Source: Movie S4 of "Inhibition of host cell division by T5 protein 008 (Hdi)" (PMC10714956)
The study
The authors express gene 008 of phage T5 in Escherichia coli from an arabinose-inducible plasmid (pBAD33) and test what its product does to the bacteria. Here they look at FtsZ, a cell division protein that assembles into a ring (the Z-ring) at the division site.

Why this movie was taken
It is one of four plasmid movies, combining normal FtsZ or a variant, F268V (phenylalanine 268 changed to valine), with either the empty plasmid or the plasmid carrying gene 008. This one shows the F268V variant with gene 008. FtsZ is tagged with mNeon (green); cell bodies appear dark in the grey transmitted-light image. Live K-12 cells lie on an LB-agarose pad with arabinose, which switches the gene on at time 0. Single panel, 100x objective, one image per minute for 60 min. The printed clock reads 00:00 in both the first and last frames, so it is not a reliable guide. Scale bar 5 µm in the matching figure.

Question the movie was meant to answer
How do the green FtsZ signal and the growth and division of these cells behave while the phage gene is being expressed?

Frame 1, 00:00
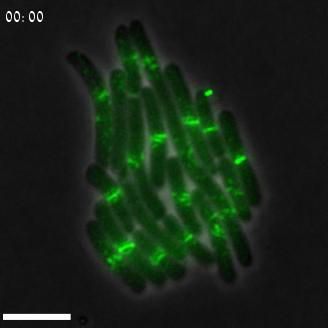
These *E. coli* have entered the experiment as a growing, division-competent microcolony: two dozen or so rods packed side by side, many with FtsZ already assembled where they would divide. FtsZ is a tubulin-like GTPase. From other work, its short filaments treadmill along the membrane, tethered by FtsA and ZipA, while the Min system and nucleoid occlusion keep them near midcell. The resulting Z-ring recruits the enzymes that build the septum.

The mNeon tag shows these rings edge-on, as bright bands across the rods, above a dimmer cytoplasmic pool. Assembly varies between cells. Some carry one tight band, whereas others have doubled, slanted or patchy bands over a short stretch of the cell, probably rings still condensing or loosely bundled filaments. One rod at the colony edge has a bright focus at its pole as well as a band farther along, perhaps a remnant of an earlier division or a misplaced assembly. Several rods are fairly long, around 5 µm or more.

Arabinose is only now inducing gene 008, so this is essentially the starting state, and F268V FtsZ can evidently form bands. If the phage product blocks this variant, bands should disperse and cells lengthen without dividing; if F268V protects, rings should persist, constrict and re-form in daughters.

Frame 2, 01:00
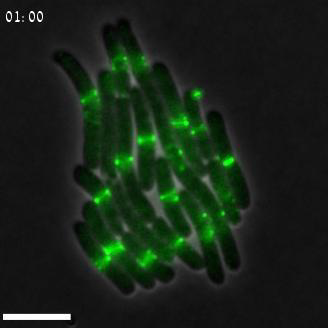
The FtsZ assemblies hold their positions through this first minute, and the rods neither lengthen noticeably nor separate. That is expected: a minute is a small part of a cell cycle, and little phage protein has probably been made yet.

Several bands now end in a bright spot at each side of the cell. This is how a hoop on the inner membrane looks in cross-section, because more labelled FtsZ lies along the line of sight at its edges. Since many cells changed together, a shift in focus from the cell surface toward mid-depth probably explains much of it, although treadmilling also rearranges filaments on this timescale. My earlier reading of doubled or patchy bands as immature rings is therefore less secure.

Still, one lower rod keeps a diffuse patch with separate foci, so its assembly may be genuinely loose. The rod at the right edge has a short, intense band, possibly a constricting ring, and the polar focus persists. Nothing yet separates inhibition from resistance.

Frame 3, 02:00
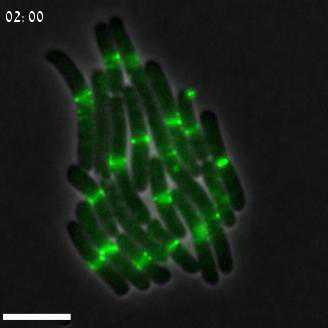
FtsZ stays assembled at the same cell sites for a second minute, while filaments within individual assemblies rearrange. The clearest case is the lower rod I called loose: its separate foci and patch now form one broader, smoother cloud, still not a tight ring. Nearby, a short slanted assembly looks like a more continuous line. Such local reshuffling fits treadmilling and lateral association of short filaments, which in wild-type *E. coli* turn over within seconds to tens of seconds. A slight focus change could also merge foci, so I would not yet call it ring maturation.

The rod at the right edge keeps its short, intense band without visible separation, and the polar focus also persists. No rod has clearly divided or lengthened. Band persistence at two minutes says little about resistance, because gene 008 product is probably still scarce.

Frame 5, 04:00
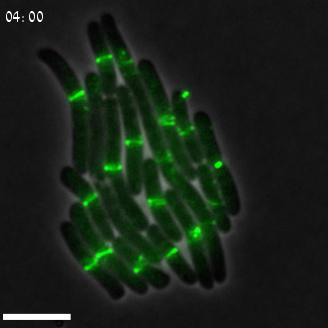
FtsZ is condensing into tighter rings in several rods. In the curved outer rod, a broad band with patches beside it has become a single thin line. One rod at the colony's tip and the pair at the lower edge have sharpened too, and in the lower rod with the cloud, FtsZ has gathered into a compact focus, not yet a ring. A faint band also emerges among scattered foci in a rod near the right edge. Better focus may contribute, but the loss of side patches supports my first reading of condensing assemblies. Probably treadmilling filaments are being aligned and bundled, helped by Zap crosslinkers.

Condensation is uneven: one upper rod shows split stripes, and a central neighbour stays diffuse. The right-edge rod's band has shortened across the cell, consistent with constriction, although separation is not visible. That rod has also lengthened slightly, so growth continues. F268V FtsZ thus still organises four minutes into induction, probably too early to test resistance.

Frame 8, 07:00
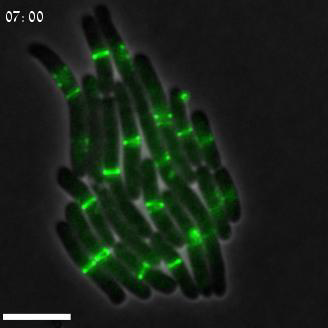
The right-edge rod has completed division, and its daughters are already rebuilding FtsZ assemblies. Its short, bright FtsZ remnant dimmed first and then vanished, leaving two cells with rounded new poles, which confirms the constriction I suspected. FtsZ now forms a band near the middle of one daughter and a broader, diffuse zone in the other. FtsZ subunits released from the old ring probably join the cytoplasmic pool and reassemble where Min inhibition is lowest.

The curved outer rod is redistributing FtsZ too: its ring has thinned while scattered foci fill part of one half, and a fainter patch marks the other. This looks like assembly at the future daughters' division sites before the parent visibly separates.

One lower rod's compact focus has loosened into a cloud again, so condensation there was not lasting. Growth continues, and F268V FtsZ still supports division at seven minutes. That division began early, however; whether the daughters' new assemblies mature will test resistance better.

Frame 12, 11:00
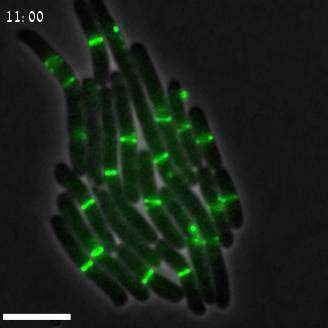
Both daughters of the right-edge division have now condensed FtsZ into narrow midcell bands. In the lower daughter, a diffuse zone became a sharp line within about three minutes. These assemblies matured after induction began, so they are better evidence than the rings present at the start that F268V FtsZ can still organise. They do not prove resistance, because the amount of phage protein is unknown.

The same condensation occurs elsewhere: a long upper rod resolves a patchy zone into stacked stripes and then one dominant line, and a central rod gathers foci into a slanted band. Probably filaments align and merge laterally as they treadmill.

Older rings are narrowing. Bands in a tip rod and a central rod have shortened, and two neighbouring rings at the lower left, previously almost continuous, are now distinct, consistent with septal constriction. No further separation is clear. Assembly remains uneven: the lower-right cloud has broken into foci, and the curved rod's far patch only flickers. The rods keep elongating, pushing the colony tip outward.

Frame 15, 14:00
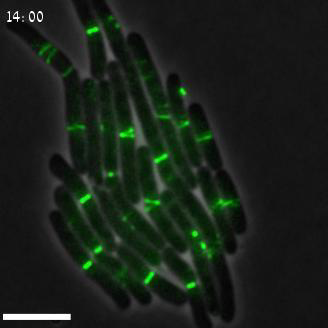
Several cells are closing their division septa. In the central rod near the colony's left side, the FtsZ ring shrinks minute by minute from a band across the cell to a single dot. The neighbouring pair at the lower left and a lower-edge rod follow more slowly. The steady narrowing supports real constriction; septal wall synthesis probably draws the membrane inward while FtsZ leaves the shrinking ring. None of these cells has clearly separated yet.

FtsZ is also moving to the next division sites. The inner lower-left rod gains diffuse signal in both halves as its old ring contracts, and the long upper rod develops faint stripes well away from its existing ring. In the curved rod, the far patch I described as only flickering has condensed into a thin ring.

F268V FtsZ is thus still forming and constricting rings at fourteen minutes, although the lower-right cloud has resolved only into a row of foci. Resistance remains plausible but unproven without the comparison movies.

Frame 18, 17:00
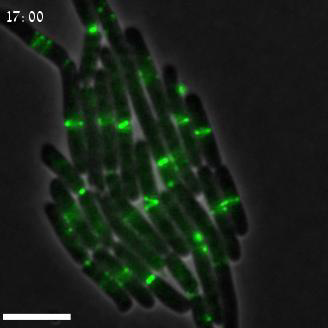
Several cells are finishing division and reassigning FtsZ to the daughters' sites. The inner lower-left ring shrinks to a spot and disappears, while its outer neighbour leaves only faint spots. In both halves of the inner cell, diffuse FtsZ grows into patches. The colony-tip rod contracts its short bar to a dot, a lower-edge ring shrinks and vanishes, and an upper rod's ring is narrowing but still a stubby bar. The central rod's dot fades as its upper half gains a midcell zone. These sequences fit septal closure followed by subunit recycling, although tight packing hides whether every pair has separated.

The curved rod makes the same handover: its old ring fades while the two assemblies flanking it persist, the lower one strengthening. In the long upper rod, the full-width line vanishes without first shrinking to a dot, as FtsZ gathers in both halves. It may be a late remnant at a closed septum, or a ring dismantled before constriction.

F268V FtsZ therefore still completes and restarts the division cycle at seventeen minutes, strengthening the case for resistance, though the lower-right foci remain unorganised.

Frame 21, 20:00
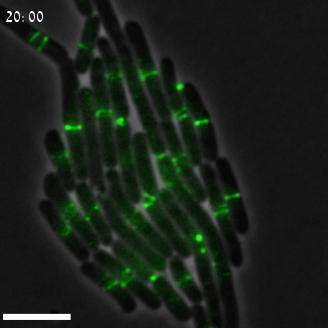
Daughter cells are separating and quickly rebuilding Z-rings. At the colony tip and in the left central rod, the last FtsZ dot fades within one to two minutes, then gaps open between rounded poles. This confirms that these constrictions completed. The short tip daughter already carries a thin midcell band, and the upper left daughter has a coarse one. The lower-left outer pair also looks separate, with a new band in its lower cell.

New sites mature elsewhere. The long upper rod's patch sharpens into a line midway along its upper half, which favours my late-septum explanation for the vanished ring over dismantling, while its lower half stays patchy. Three other rings shrink or fade as FtsZ builds in adjoining halves, consistent with subunit recycling.

Not all assemblies tighten: one right-side line splits into two stripes, and the lower-right pair of foci persists. Still, at twenty minutes post-induction, F268V FtsZ supports both division and renewed assembly, as resistance predicts; proof needs the comparison movies.

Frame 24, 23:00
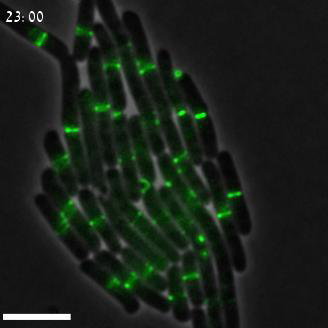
Split FtsZ assemblies are merging into single rings. Both doubled right-side assemblies become one short, bright band, and the curved outer rod's upper pair becomes one dominant stripe with a faint neighbour. The split line I cited at 20 minutes as failing to tighten was therefore only an intermediate. Filaments are probably aligning and bundling as they treadmill. Brief defocus blurred the first minute, but the sharper bands persist afterwards.

Division continues alongside. In an upper rod, the bright dot dims to a small remnant as a gap opens between poles, and paired foci appear midway along the lower daughter, likely both edges of a nascent ring. A central band disappears at another new cell boundary. At the lower edge, a septal spot vanishes and the daughter pivots away from its sister, while its neighbour's patch becomes a clean ring.

The lower-right foci remain unresolved, and a central V rounds into a hook, perhaps a tilted or incomplete ring. Overall, F268V FtsZ keeps assembling and dividing at 23 minutes.

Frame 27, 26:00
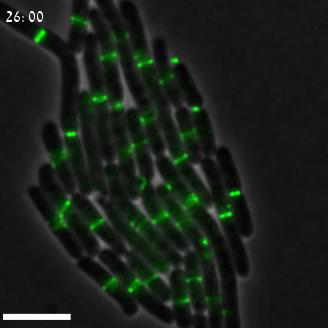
FtsZ passes from a closing septum to two new division sites within about two minutes. In the rod just inside the right edge, the short bright band shrinks to a dot by 24 minutes and is gone by 25, with rounded poles now meeting there. Diffuse FtsZ then appears in both halves and by 26 minutes forms paired foci in the upper daughter and a coarse midcell band in the lower. Released subunits probably supply both sites. The short bands I credited to merging at 23 minutes were therefore probably already constricting.

The outermost neighbour's ring has also contracted to a dot, but its halves show no new assembly yet, and the curved outer rod's lower ring has shortened. New bands are condensing in several central and lower rods, and the curved rod's upper doublet is now a single ring.

The central hook and lower-right foci still resist tightening. F268V FtsZ keeps cycling at 26 minutes, consistent with resistance.

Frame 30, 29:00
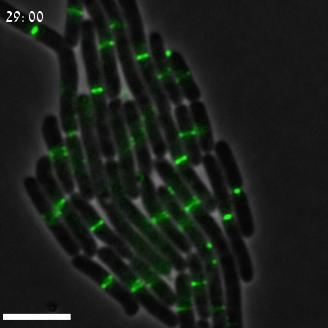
FtsZ rings are closing septa in parallel along the colony margin. Both rings of the curved outer rod shorten: the lower passes from bar to dot, then leaves only a faint line at 29 minutes as diffuse FtsZ builds in the cell below. The two right-side rods also contract bars to dots. In the outer upper pair that showed no new assembly at 26 minutes, the septal dot is gone by 28 and faint bands mark both daughters, so recycling there was merely delayed.

Some young assemblies lose order instead. In two central rods, the coarse bands I called condensing at 26 minutes spread into lengthwise streaks and patches, so that reading was premature; the hook also fades. These may be labile early assemblies, or partial sensitivity to the phage protein. Elsewhere FtsZ still tightens, with an upper doublet becoming one narrow ring. Ongoing constriction favours resistance, but the central cells need watching.

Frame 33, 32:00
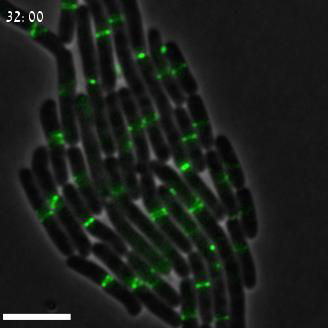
FtsZ in the central rods has regained order. The lengthwise streaks at 29 minutes first gather into broad zones, then by 32 minutes form slanted bands with bright edges in two adjacent rods. This favours labile early assembly over sensitivity to the phage protein, although a third neighbour remains patchy.

At the colony margin, both septal dots of the right-side rods fade within about two minutes, and rounded poles now separate the daughters. Faint bands or diffuse zones of FtsZ appear in their halves, again suggesting subunit recycling. The curved rod's lower septum likewise loses its last line, and a cleft opens while the cell below gathers a patch. Two upper rods are now constricting, their bars shrinking to dots.

The curved rod's upper assembly, which had narrowed steadily for several minutes, dims to about half its peak and spreads into slanted patches beside the site. No gap is visible there yet, so this could be filaments leaving a nearly closed septum or a ring losing order. Two long lower-central rods keep mostly diffuse FtsZ. Division nevertheless continues at 32 minutes, as resistance predicts.

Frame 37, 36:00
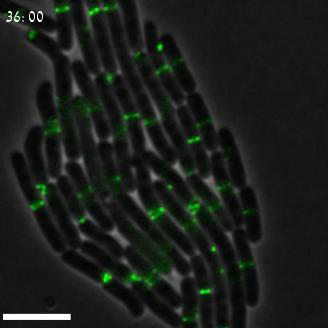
FtsZ completes another round of septal closure and handover. In two upper rods, the septal dots fade by 34 minutes and rounded poles then part. A right-central ring shrinks from bar to spot and weakens to a faint remnant while the poles separate; its lower daughter gains an FtsZ band, and a diffuse zone forms in the upper one. A left-side rod follows, bar to dot to trace.

Daughters along the right margin have turned the faint FtsZ I saw at 32 minutes into distinct midcell bands. The two central slanted bands straighten into narrow transverse rings, further supporting labile early assembly over sensitivity. Treadmilling filaments probably align and bundle as each site matures.

At the upper-left junction, the sisters slide past each other, leaving FtsZ at one daughter's new pole, so disassembly can apparently lag separation. Some central rods and the long lower-central pair remain diffuse or patchy, and an upper-right focus persists. Division and growth nevertheless continue at 36 minutes, consistent with resistance.

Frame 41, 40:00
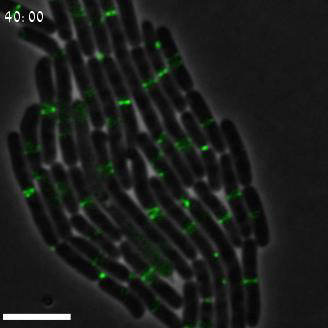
FtsZ again leaves closing septa and reassembles in the daughters. A lower-central rod's ring contracts from bar to dot by 39 minutes and leaves a faint line at 40. The lower-left edge assembly, already a dot at 36 minutes, stays compact and dims, while its inner neighbour's septal spot disappears as patches form in the adjoining halves. In the left curved rod, a hooked assembly fades as a diffuse zone builds in the upper half, again suggesting subunit recycling.

New rings mature alongside: an upper-right rod condenses a faint patch into a line within about two minutes, and one right-margin daughter's ring sharpens. The new-pole remnant at the upper left fades, supporting disassembly that lags separation.

Of the two central bands I said had straightened, one brightens but the other loosens into faint foci, so that assembly was less settled. Two paler rods keep diffuse FtsZ; they may be slightly out of focus or physiologically compromised. Most cells still cycle at 40 minutes, consistent with resistance.

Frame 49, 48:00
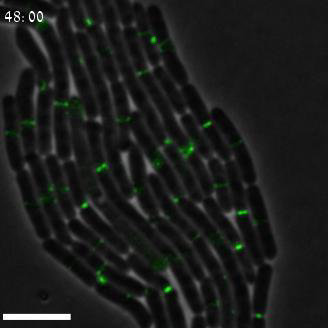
F268V FtsZ is finishing old septa and building the next rings in their daughters. In one lower-central rod, a coarse patch tightens into a line by 43 minutes, shrinks and is gone by 48, with rounded poles meeting there. The left-edge septal signal also goes, leaving a distinct band in the upper daughter and a fainter one in the lower. An upper-central ring fades as its lower daughter gains a band. Four more rings, two near the right edge and two at the lower end, narrow, three of them to compact dots, probably as septal synthesis pulls the membrane inward.

The central looped cluster takes part too. From 43 to 46 minutes it contracts into a small hollow loop, then dims and disappears at 47-48 as a cell boundary forms there. A hollow, shrinking outline fits a constricting ring seen tilted rather than edge-on, so some irregular shapes in this packed region may be viewing angle rather than faulty assembly. The left curved rod's diffuse zone has condensed into a ring.

The two pale rods keep diffuse FtsZ while adjacent cells stay sharp, making local compromise likelier than defocus. At 48 minutes most cells still cycle, consistent with resistance.

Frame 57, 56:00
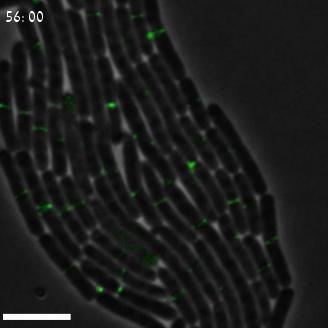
FtsZ is vacating a wave of closed septa and condensing at the next division sites. Three septal foci along the right side fade by about 52 minutes, leaving rounded poles, as do the lower-central focus and two at left-centre. On the left, a full-width ring shortens, then dims as a gap opens between daughters; an upper-central ring contracts to a bright bar. The irregular central cluster compacts to one focus, so loose geometry need not prevent later contraction.

New assemblies mature meanwhile: the lower-left cloud gathers into a transverse band, and thin rings appear in a left-side rod, a central rod and one right-margin rod, probably as treadmilling filaments align.

One long right-margin rod instead loses its faint band while elongating, without visible constriction. Bleaching, unstable assembly or partial sensitivity could explain it. The pale rods still keep FtsZ diffuse. At 56 minutes most cells still grow and divide, consistent with F268V resistance.

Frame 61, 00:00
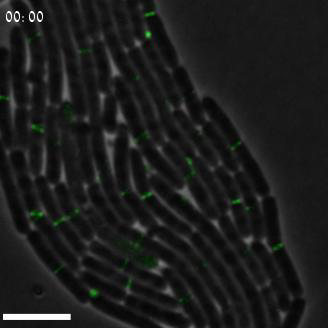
F268V FtsZ is still cycling at 60 minutes, when the printed clock wraps to zero. In the upper-central rod, the bright bar shrinks to a spot and vanishes by 59 minutes, and a short daughter with a rounded pole separates. One lower-left septal focus also disappears as its cells part. Its neighbour stays an unchanged dot, as it has since about 36 minutes, so that one may be a stalled septum or a leftover aggregate.

FtsZ also condenses at new sites. The long right-margin rod that had lost its band forms a clear midcell ring from 58 minutes, so instability or delayed assembly now explains that loss better than bleaching or lasting sensitivity. It has reached about 8.5 µm, whereas its mother was about 7 µm shortly before dividing, so this division is late. Patches in adjacent lower-left rods align into transverse bands, probably through treadmilling and bundling.

The compact central focus reopens into a hooked string of foci, so my contraction reading there was premature. The pale rods keep FtsZ diffuse.

Most cells neither filament nor lose Z-rings. In the companion movie of wild-type FtsZ with gene 008, every distinct assembly is gone by about 15 minutes and the cells elongate without dividing, whereas F268V with the empty plasmid behaves much as here. F268V resistance is therefore well supported, although proof that these cells make the phage protein is still needed.

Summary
FtsZ marks each next division site in these *E. coli*. From other work, treadmilling filaments tethered to the membrane organise the enzymes that build the septum. At the start, rods carried bands and patches of F268V FtsZ, and the right-edge rod had divided by about 6 min. Its daughters formed narrow bands by 11 min and divided again at about 28 and 31 min, and one granddaughter divided at about 51 min: cycles of 22–25 min, all under induction. From 14 min the same sequence ran across the colony: patches tightened, rings shrank to dots, the dots faded, rounded poles separated and FtsZ reappeared in the daughters, sometimes within two minutes. Released subunits probably supply the new sites. Assembly was not always orderly. Central bands broke into streaks near 29 min and regained order by 32–36 min, though one later loosened. A looped cluster proved able to contract and close at 43–48 min. One long right-margin rod lost its band near 53–57 min but had a clear ring by 60 min. Growth pushed many cells out of view. FtsZ signal dimmed overall, yet rings were still forming and septa closing at 60 min.

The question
During arabinose induction, most cells kept growing, assembling F268V FtsZ rings and dividing; the colony did not turn into undivided filaments. The best evidence is the right-edge lineage, whose later rings formed and closed well after induction, together with handovers across the colony at 17–26 and 32–36 min and rings at 60 min. The companion movies give the contrast. Wild-type FtsZ with gene 008 fell from about eight distinct assemblies to none by 15 min, and those few cells grew into filaments; here two to three dozen assemblies were still detectable at 15–30 min. F268V with the empty plasmid looked much like this movie, and wild-type FtsZ with the empty plasmid also kept rings and divided. Together they strongly support resistance of F268V to the gene 008 product. Still missing are proof that this strain makes the protein and more than one field per condition. Two right-margin sisters born near 31 min had not divided by 60 min, so slight partial sensitivity remains possible, although crowding or slowing growth could also delay them.

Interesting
1. Two pale rods with diffuse FtsZ, one toward the left and one at lower centre, show no clear growth from 23 to 60 min while neighbours grow and divide; the left one stays near 7 µm. They are probably damaged or de-energised rather than specifically blocked in division, which usually lets cells elongate, as it does in the wild-type movie with gene 008. Moderate confidence. Test with membrane-potential and viability dyes, comparing their frequency with and without gene 008.

2. Some bright FtsZ foci persist while ordinary septal dots vanish within a few minutes: one near a pole in the upper-right group for the whole hour, and one at the lower left from about 36 to 60 min. They could be stable aggregates, polar remnants or stalled septa. In other work, FtsZ mutants resistant to phage lambda Kil formed polar puncta, ring doublets or structures along the long axis [PMC3961180], so F268V itself might stabilise such structures. Persistence is certain, the cause is a guess. Test by FRAP, a membrane dye and an aggregate marker such as IbpA, and by counting foci in F268V and wild-type FtsZ without gene 008.

3. FtsZ signal falls strongly in all four plasmid movies, including both empty-plasmid ones, so the dimming is not an effect of gene 008. In the wild-type movie with gene 008, cytoplasmic signal more than halved between 10 and 20 min while one cell pair grew only about 1.3-fold, so growth dilution alone is too small and bleaching probably adds to it. Moderate confidence, because the display cuts off dim signal. Test by varying light exposure and measuring FtsZ by immunoblot.

